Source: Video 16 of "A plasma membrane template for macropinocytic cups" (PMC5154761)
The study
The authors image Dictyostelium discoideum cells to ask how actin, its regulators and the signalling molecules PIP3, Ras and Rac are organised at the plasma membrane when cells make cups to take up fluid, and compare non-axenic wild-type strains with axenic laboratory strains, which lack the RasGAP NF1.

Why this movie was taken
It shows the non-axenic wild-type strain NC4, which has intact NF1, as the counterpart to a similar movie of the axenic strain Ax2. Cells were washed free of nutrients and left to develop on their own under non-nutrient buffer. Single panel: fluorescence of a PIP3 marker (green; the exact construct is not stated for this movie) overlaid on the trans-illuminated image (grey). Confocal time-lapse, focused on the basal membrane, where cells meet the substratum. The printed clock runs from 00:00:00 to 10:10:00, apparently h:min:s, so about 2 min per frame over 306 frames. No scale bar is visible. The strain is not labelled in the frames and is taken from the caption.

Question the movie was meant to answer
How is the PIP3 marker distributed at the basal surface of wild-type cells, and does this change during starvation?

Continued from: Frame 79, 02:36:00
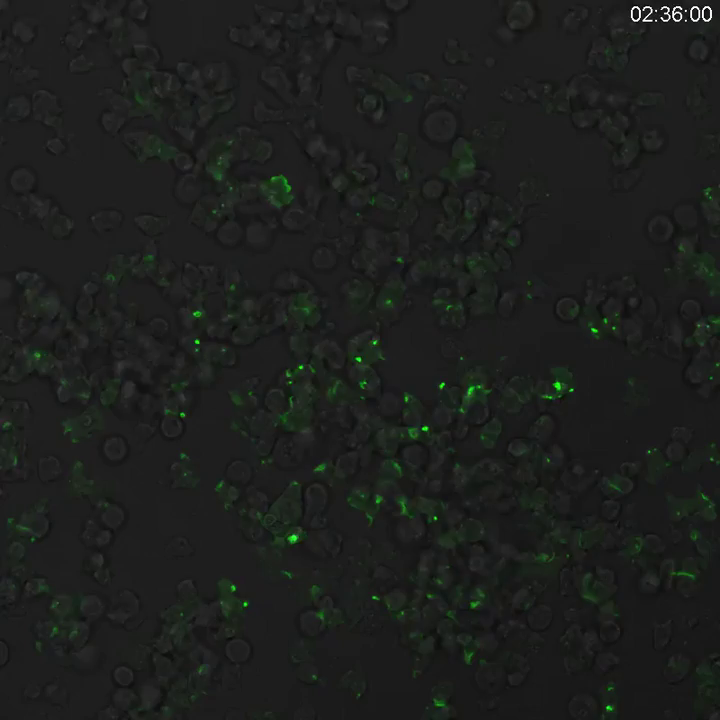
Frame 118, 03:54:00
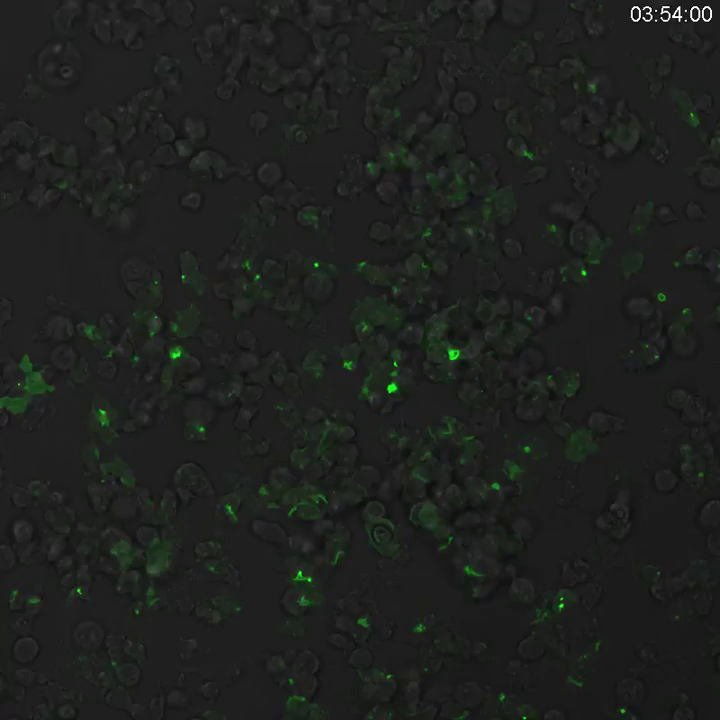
The amoebae are nearly four hours into starvation and still build PIP3 domains locally and briefly, without streams or a common orientation. In other work, cells at about this stage are raising cAMP receptors and beginning to signal, so this machinery may be changing before movement visibly does. Sharp PIP3 lines, some along a loose diagonal file of cells, stood out at 220 min, but that arrangement is gone now, so it was not a lasting stream.

Cup-like structures persist: one clump cell has a thick, bright ring around a small dark centre, and a tiny closed ring lies beside cells near a gap. These are probably cups cut across or young vesicles, though phagosomes remain possible. By contrast, a dim cell holds a large, structured round body without a bright PIP3 rim, probably an older vacuole with ingested material.

One flattened, spiky cell glows across most of its footprint. It could carry a broad basal PIP3 domain, but high marker expression or close adhesion would look similar.

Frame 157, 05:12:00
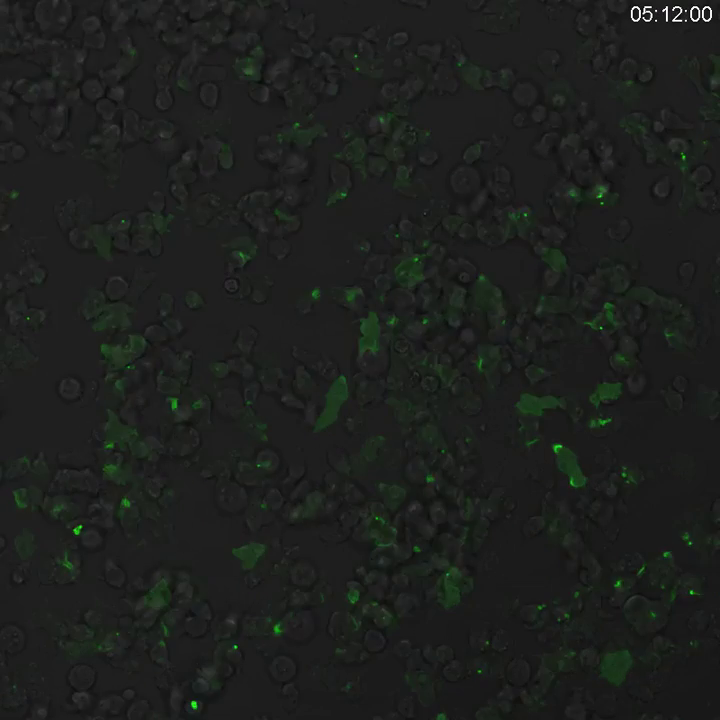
The amoebae may be starting to shift shape after five hours of starvation, with more labelled cells spread flat or drawn out, but they still show no streams or common orientation. Cells at this stage normally become more polarised as cAMP signalling begins. Greater adhesion or a slight focus change could also make footprints more visible, and a few such cells were present earlier.

Bright PIP3 domains are thinning out meanwhile, to about 22 per frame in the last half hour from about 30 over the previous 78 minutes. Labelled footprints have not shrunk or dimmed, so there are now fewer domains for the membrane in view. What remains often sits at cell edges. At 286 min one flattened cell had a long line along a single margin, and at 300 min another had a crescent on one side, probably marking leading edges. Now an elongated cell carries caps at both tips with a dimmer body between, so its elongation does not mean a single settled front. A smooth, spindle-shaped cell beside a gap glows evenly without a strong cap; this is more likely unbound marker than broad PIP3.

Thick rings like the one at 234 min are not obvious now. Fewer cups and ruffles would fit the thinning, but rings are too rare here to count.

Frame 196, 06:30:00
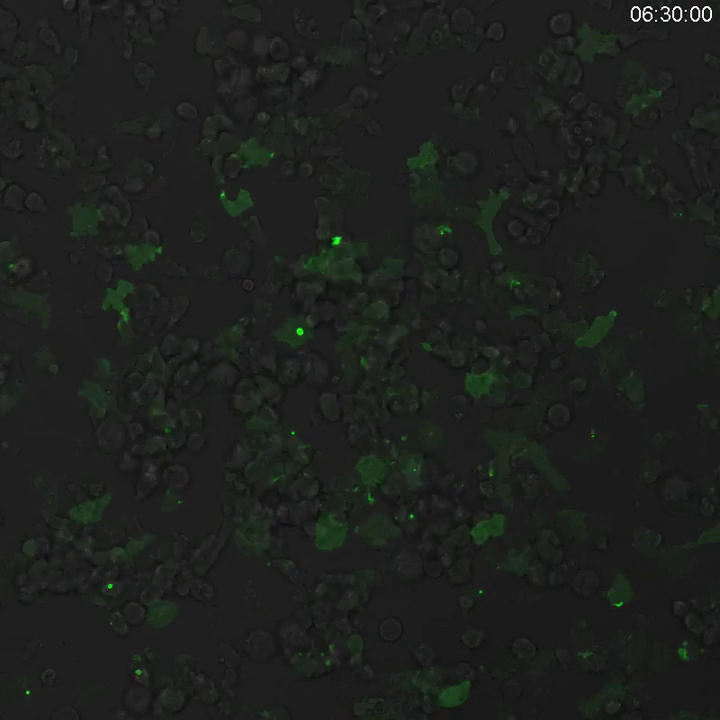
The amoebae have kept the flatter, more spread shape that was only tentative at 312 min, since broad labelled footprints recur throughout these 78 minutes. Developing cells normally become more adhesive and polarised, but a slow focus change remains possible. One cell now has a broad, ragged end narrowing to a thin tail, probably front and rear. A few unlabelled cells are also drawn out side by side, yet clumps still regroup without lasting streams.

As the cells spread, their PIP3 domains become scarcer: about 15 bright lines and spots per frame in the last half hour, although more labelled footprint is in view than at 4 h. Most flattened cells glow dimly and evenly, probably from unbound marker, while bright PIP3 stays at margins: short crescents on single edges at 352 and 364 min, and a thin arc along one end of a cell now. Other work also finds less fluid uptake after 6 h of starvation (PMC10056890), so cups and ruffles are probably being shut down.

They are not gone. A flattened cell beside the central clump had a bright spot at its edge at 386 min, and at 388 and 390 min it holds a sharp PIP3 ring around a dark centre in the same place. This is probably a cup or young vesicle, and it is one of the few domains here that outlasts the sampling interval.

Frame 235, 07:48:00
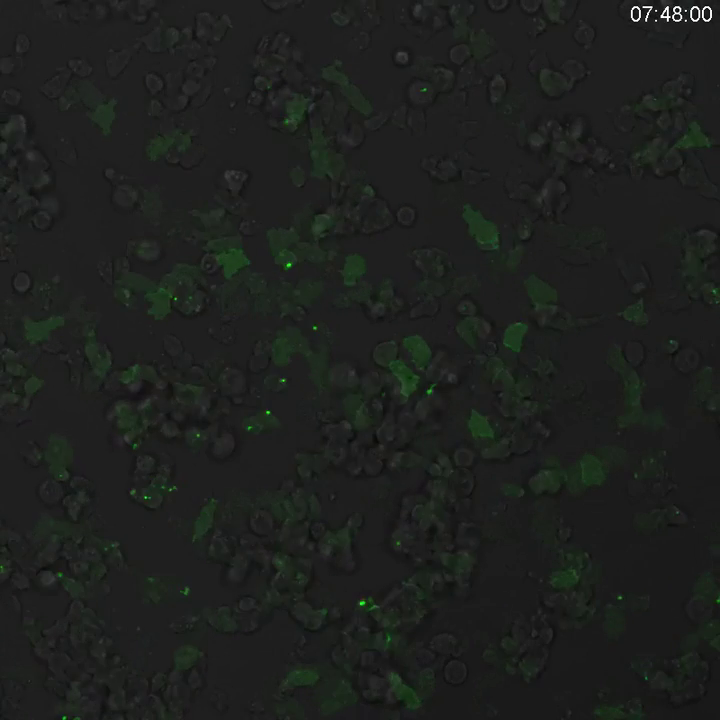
The amoebae now make few PIP3 domains, nearly eight hours into starvation, while staying flat and spread. Bright spots and lines average about 9 per frame over these 78 minutes, against about 19 in the previous 78. Labelled footprints stay broad and dim only slightly, so bleaching alone is an unlikely cause, though focus may contribute. Small fluctuations ride on this low level: curved and branching ruffle-like lines at 404 min, few bright structures at 428 min, spots and short lines again by 442 min. Now bright PIP3 is mainly in small spots, including a cluster in one small clump, and in a thin line along one margin of a spread cell, probably a leading edge.

The sharp ring of 390 min stays in its flattened cell at 392 min, is replaced by an open arc at the cell margin at 394 min, and is gone by 396 min. That is longer than a newly closed macropinosome is expected to keep PIP3, so it was perhaps a slow cup or a phagosome.

Clumps still regroup without lasting streams. Some cells draw out into thin strands at 464 min, but mostly clumps are left by 468 min. In other work streaming aggregates appear at about 8 to 10 h (PMC6478855), so aggregation is not clearly late.

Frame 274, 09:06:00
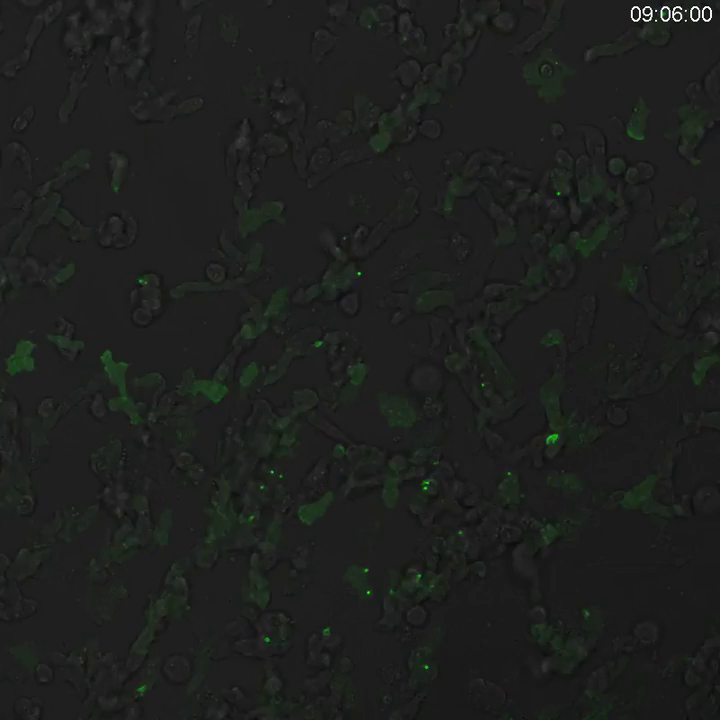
The amoebae have visibly entered aggregation: many are now long, slender and joined in branching files, several running along a shared diagonal. A column of elongated cells had formed near the centre by 508 min, but it broke up and clumps still dominated at 532 min, so the widespread change came mostly in the last 14 minutes. Developed cells relay cAMP, polarise towards it and stick end to end, which probably explains the files, though cAMP itself is not visible. When neighbouring cells shift together in these minutes, they mostly go one way along the diagonal, as expected if they share an attractant source outside the field. Labelled cells that could be followed from 470 to 500 min already had a net drift towards that side, so directed movement probably began before the files lasted. Streaming at about nine hours is within the usual range.

PIP3 has stayed local and scarce through this change, at about 9 bright domains per frame, much as in the previous interval. One wedge-shaped cell carries a crescent along its broad end and tapers behind, probably a leading edge, while many slender cells show only dim, even signal and no strong cap. A compact, bright hook at the end of another cell and clustered spots nearby could be small cups, vesicles or protrusions. Polarisation therefore has not visibly abolished cup-like structures, nor produced broad basal patches.

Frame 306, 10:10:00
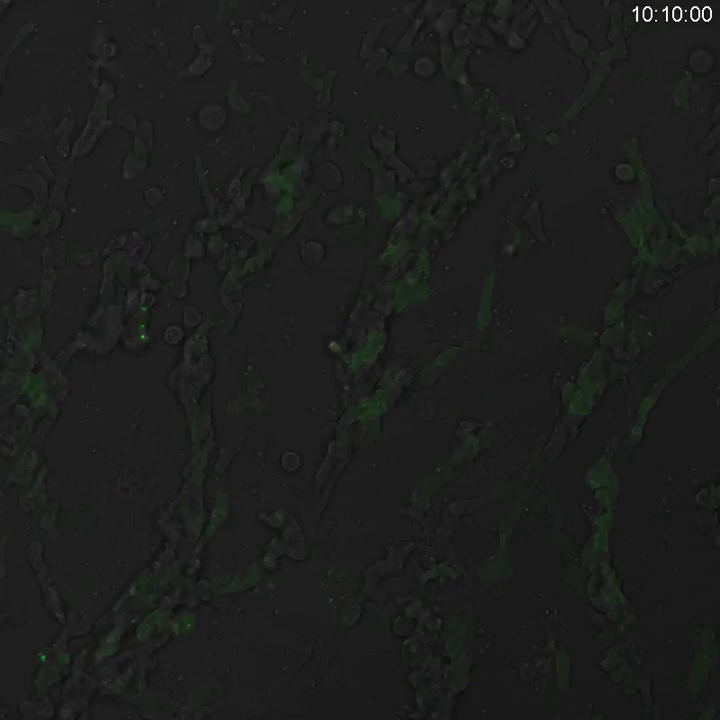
The amoebae have consolidated their files into thick, branching streams separated by cleared ground, so aggregation is now well established. The main streams share a diagonal, with slender cells packed end to end and side by side, as expected from cAMP relay and cell adhesion. A few rounded cells remain outside them, perhaps unresponsive or lagging. One flat, labelled cell containing a round body can tentatively be followed from isolation at 546 min into the central stream now, and cells in general move the same way along the diagonal, but the aggregation centre is not in view.

PIP3-rich spots and edges, already few when the files formed, have dwindled further, from about 9 to about 2 per frame. Bright edges and hooks were still evident at 568 min, whereas most labelled cells now show dim, even signal, with isolated spots and a short row in one clump. The labelled footprint in view has also shrunk by about half, so some of this loss is probably cells climbing over one another out of the basal plane. Stable polarity and less cup formation could explain the rest. Basal PIP3 therefore stayed local throughout, and no sustained broad patches were demonstrated.

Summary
Starving NC4 amoebae build PIP3 in small membrane domains, make fewer of them over hours, and then aggregate into streams. From other work, Ras activates PI3-kinase to make PIP3, phosphatases remove it, and Ras–PIP3 patches template the actin of cups and ruffles. From 0 to about 78 min, PIP3 formed short arcs, edge lines, spots and occasional rings (38 min), about 50 per frame, probably ruffles, protrusions and small cups or vesicles. Most could not be found 2 min later, and one nearly stationary cell lost a PIP3 wedge between 72 and 74 min, then marked other sides. Similar domains persisted at 2.5–4 h, including a thick ring at 234 min. From about 5–6.5 h, cells became flatter and more drawn out, while bright domains thinned to about 15 per frame by 6.5 h and 9 by 7–8 h. One ring lasted from 388 to 392 min. Slender cells in branching files were widespread by 546 min, and thick streams by 610 min, when about 2 bright domains remained per frame. cAMP relay and cell adhesion probably drove streaming; neither was measured.

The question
At the basal surface, the PIP3 marker is confined to small, mostly short-lived spots, arcs, edge lines and rings over a dim footprint (0, 38 and 72 min). I saw no sustained broad patches, though some evenly bright cells (234 min) remain ambiguous. In the companion Ax2 movie, by contrast, patches several times larger spread through the field by 2 h and have largely subsided by about 8 h, before Ax2 streams too. In NC4 the pattern stays local but does change: relative to the labelled footprint in view, bright domains hold steady for about 4.5 h, then fall about threefold by 7.5 h, an hour or more before lasting streams. Footprints dim little over that time, so bleaching alone is unlikely; slow focus change is not excluded. The final drop at 610 min also includes cells leaving the basal plane. Two-minute sampling leaves most lifetimes and cup closure unresolved. The strain comparison fits loss of NF1 enlarging the patches, but Ax2 has other differences, so NF1 mutants in an NC4 background are needed.

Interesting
1. PIP3 domains switch sides in a nearly stationary cell (72–78 min) and in a second followed cell (126–134 min), and other cells carry several domains at once (68 min). Domains may compete for a limited activator before stable polarity arises. Confidence is moderate, from two followed cells. Imaging every few seconds with Ras and PIP3 reporters, with and without PI3-kinase inhibition, would test this.

2. Large round bodies inside cells, some structured, persist without a bright PIP3 rim (72 and 234 min). They may be old vacuoles or engulfed cells or debris that have lost PIP3. Confidence is moderate that they are inside, since two travel with their cells, and low for what they are. Z-stacks with fluid dye, labelled bacteria or labelled neighbours would identify them.

3. PIP3 domains decline well before streaming, which spread late and quickly between 532 and 546 min. Streaming therefore cannot be the cause of the main decline; starvation itself may shut down cup formation, as fluid uptake falls after 6 h of starvation in other work (PMC10056890). Confidence is high for the order, moderate that cups are what is lost. Dextran uptake, a membrane reference marker and non-aggregating mutants, such as adenylyl cyclase A nulls, would separate starvation from aggregation, focus and bleaching.

